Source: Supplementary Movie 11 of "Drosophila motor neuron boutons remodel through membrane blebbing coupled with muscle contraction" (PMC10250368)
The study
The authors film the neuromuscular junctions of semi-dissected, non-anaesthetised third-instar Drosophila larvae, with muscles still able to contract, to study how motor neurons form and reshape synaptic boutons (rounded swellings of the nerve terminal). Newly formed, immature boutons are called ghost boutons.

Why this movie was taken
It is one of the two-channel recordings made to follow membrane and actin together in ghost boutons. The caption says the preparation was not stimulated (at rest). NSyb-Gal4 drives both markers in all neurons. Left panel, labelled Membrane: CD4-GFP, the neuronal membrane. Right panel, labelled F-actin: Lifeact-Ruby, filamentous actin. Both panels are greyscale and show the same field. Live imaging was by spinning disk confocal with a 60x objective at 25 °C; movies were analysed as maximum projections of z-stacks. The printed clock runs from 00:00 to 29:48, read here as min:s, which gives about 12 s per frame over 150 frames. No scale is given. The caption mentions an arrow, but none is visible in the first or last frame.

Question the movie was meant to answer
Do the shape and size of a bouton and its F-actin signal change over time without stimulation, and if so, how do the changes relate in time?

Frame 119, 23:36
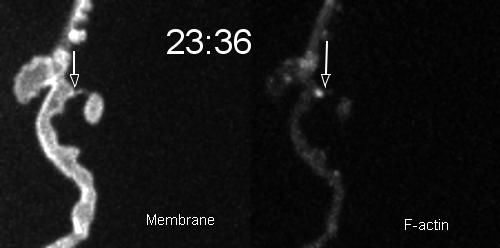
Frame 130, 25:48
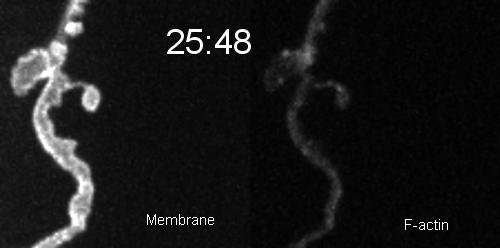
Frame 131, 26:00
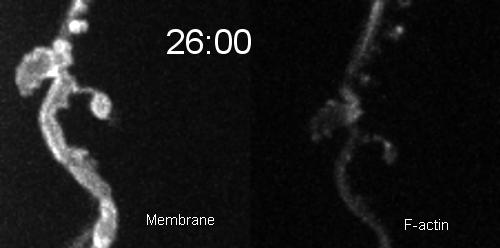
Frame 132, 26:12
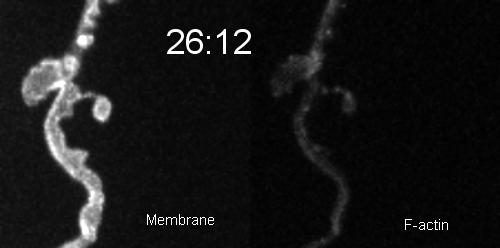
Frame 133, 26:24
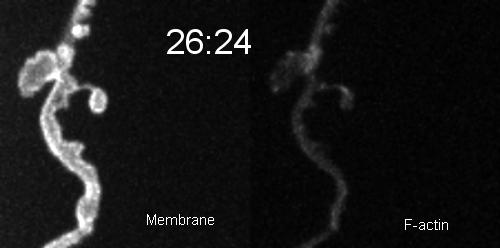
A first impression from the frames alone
An unstimulated bouton shrinks while F-actin enters it through its neck, and does not refill. In the frames the smooth, actin-poor bouton narrows from about 22:12, fills with Lifeact from about 24:00, and ends smaller, rounder and actin-rich. Its F-actin keeps rising until about 27:00, after most of the shrinkage. Known from other cells: a bleb retracts as an actin cortex reforms under its membrane. Inference: the bouton may behave like a long-lived bleb held inflated for 20 minutes before it gains a cortex. The fast narrowing starts before the strong actin influx, so actin may finish or lock in the shrinkage rather than start it. The end state could be retraction or the first step of stabilisation.

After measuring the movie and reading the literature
One resting bouton narrows before actin fills it
Without stimulation, one round swelling on a fly motor nerve narrowed abruptly and lost about a third of its projected area, and the strong entry of actin through its thin stalk began about one to two minutes after the narrowing did, while the later part of the area loss overlapped with it.

What cannot be tested comes first. These are maximum projections without volume, myosin or drug data for this bouton, and only one bouton has its shrinkage onset on film. What follows is an order of events in 1 of 1 bouton, not a mechanism.

A round bouton hangs from a motor nerve branch on a thin neck. For about twenty minutes its projected area is steady and it holds little F-actin, though it slowly becomes oval. From about 21.8 min it narrows by nearly a fifth in under two minutes while lengthening a little; then it shortens. It ends 29% smaller at a fixed threshold and 35% smaller with a half-maximum outline.

Strong F-actin entry is later. Fitted onsets are 23.0 min for mean Lifeact and 23.6 for its sum, with plateaus near 28; half-changes are 22.8 min for width, 23.6 for area and 25.4 for Lifeact. The branch stays steady. Three results go against a clean order. At 10% of the change, Lifeact sum (21.2) and mean (22.2) come before area (22.4). At 90%, area and Lifeact coincide at 27.0. Summed membrane signal falls late but ends above its starting value. Width leads; area loss overlaps actin entry.

A Lifeact spot at the neck base stays bright for 16 frames from 21:00 and fades as actin shows in the neck and on the neck side of the bouton. Equal earlier flashes came without shrinkage, so a trigger role is untested and doubtful.

In Movie 12 a bouton is already shrinking at frame 1. It shrinks for nine minutes with flat Lifeact, gains actin, then loses some while still shrinking. Its neighbour gains actin with little change in size. This is compatible with size change before actin, but cannot test onset, and it speaks against actin simply holding the smaller size. Movie 17 shows myosin II gathering as a bouton shrinks. Movies 6, 8 and 9 show nothing comparable by eye.

The source paper reports the event. Supplementary Fig. 8b shows this bouton, its caption names shrinkage with actin accumulation, and its plots show actin falling at the base while rising in the bouton. The text calls the two concomitant and proposes stabilisation within a bleb framework. Left as new is a lag of one to two minutes in one bouton. In a published bleb model the cortex re-forms before retraction, and membrane shrinkage must accompany it. The observation stands; the biology is largely the authors' own.

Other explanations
1) Shrinkage and actin entry are concomitant parts of one process, as the authors say, with weak cortical actin present from the start. About 20%. For: 10% and 90% crossings overlap, and Lifeact creeps up beforehand. Against: fitted onsets and half-changes differ by more than 1 min.
2) Actomyosin at the neck base, or myosin II in the bouton, starts the narrowing. About 12%. For: the neck spot is sustained from 21:00; myosin II gathers in a shrinking bouton in Movie 17. Against: no myosin in this movie; equal earlier spot peaks caused no shrinkage; n = 1.
3) Rotation, flattening or z-elongation at constant volume. About 8%. For: projection only, in-plane lengthening during the fast phase, and summed membrane no lower than at the start. Against: area keeps falling as the long axis shortens from 34 to about 28 px and the width does not recover. Rigid rotation was not formally excluded, because the neck stub blurs the outline.
4) Muscle twitch. About 3%. For: a twitch at 26:00 precedes the second actin rise. Against: shrinkage and actin entry were both under way, with no jump above 4 px between frames 81 and 129.
5) Threshold, focus, bleaching or channel-delay artefact. About 2%. Against: half-max outline, stable branch, delay under one frame.
Early degeneration of the bouton is compatible with the first reading and is not excluded; it stays attached to the end.

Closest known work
NEAREST: PMC10250368 (opened): same bouton, same shrinkage, same actin gain, same base-to-bouton handover, same bleb and stabilisation reading. Left as new: only that, in this one bouton, fitted narrowing leads fitted strong actin entry by about 1.2-1.8 min, which the paper folds into 'concomitant'.
PMC4632591 (opened): bleb-retraction model; a cortex re-forms, then the bleb retracts over 1-2 min, and cortex retraction alone is not enough without membrane shrinkage. Same coupling; differs in cell type, time scale and order.
PMC2064524 (cited there): could not be opened; not used as a test.
PMC2724735 (passages): ghost boutons stabilise or are shed over hours; no actin timing in the passages read.
PMC6709223 (passages): activity-dependent ghost-bouton budding; no shrinkage with actin timing found.
PMC7817837 and PMC4026379 (abstracts only): cortex reassembly in retracting blebs; actin regulators in bouton formation.

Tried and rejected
Bleaching or gain: rejected, branch Lifeact and CD4 are steady. Threshold effect: rejected with a half-max outline. Concentration of a fixed actin pool: summed Lifeact more than doubles, though a sum in a projection is only a proxy. Channel delay: under one 12-s frame. Twitch as trigger of onset: no jump. First segmentation lost the bouton late because of its solidity limit; redone. Movie 17 tracking jumped between two objects; only rows on the bouton were read (6,381 px at 5.2 min, 2,973 at 63.7 min, down 53%; myosin 98th percentile 108 to about 240-254, near saturation); no order of onset was extracted. Claims dropped: that the bouton ends rounder than it began; that Movie 12 repeats the onset order; that summed membrane shows a net loss.

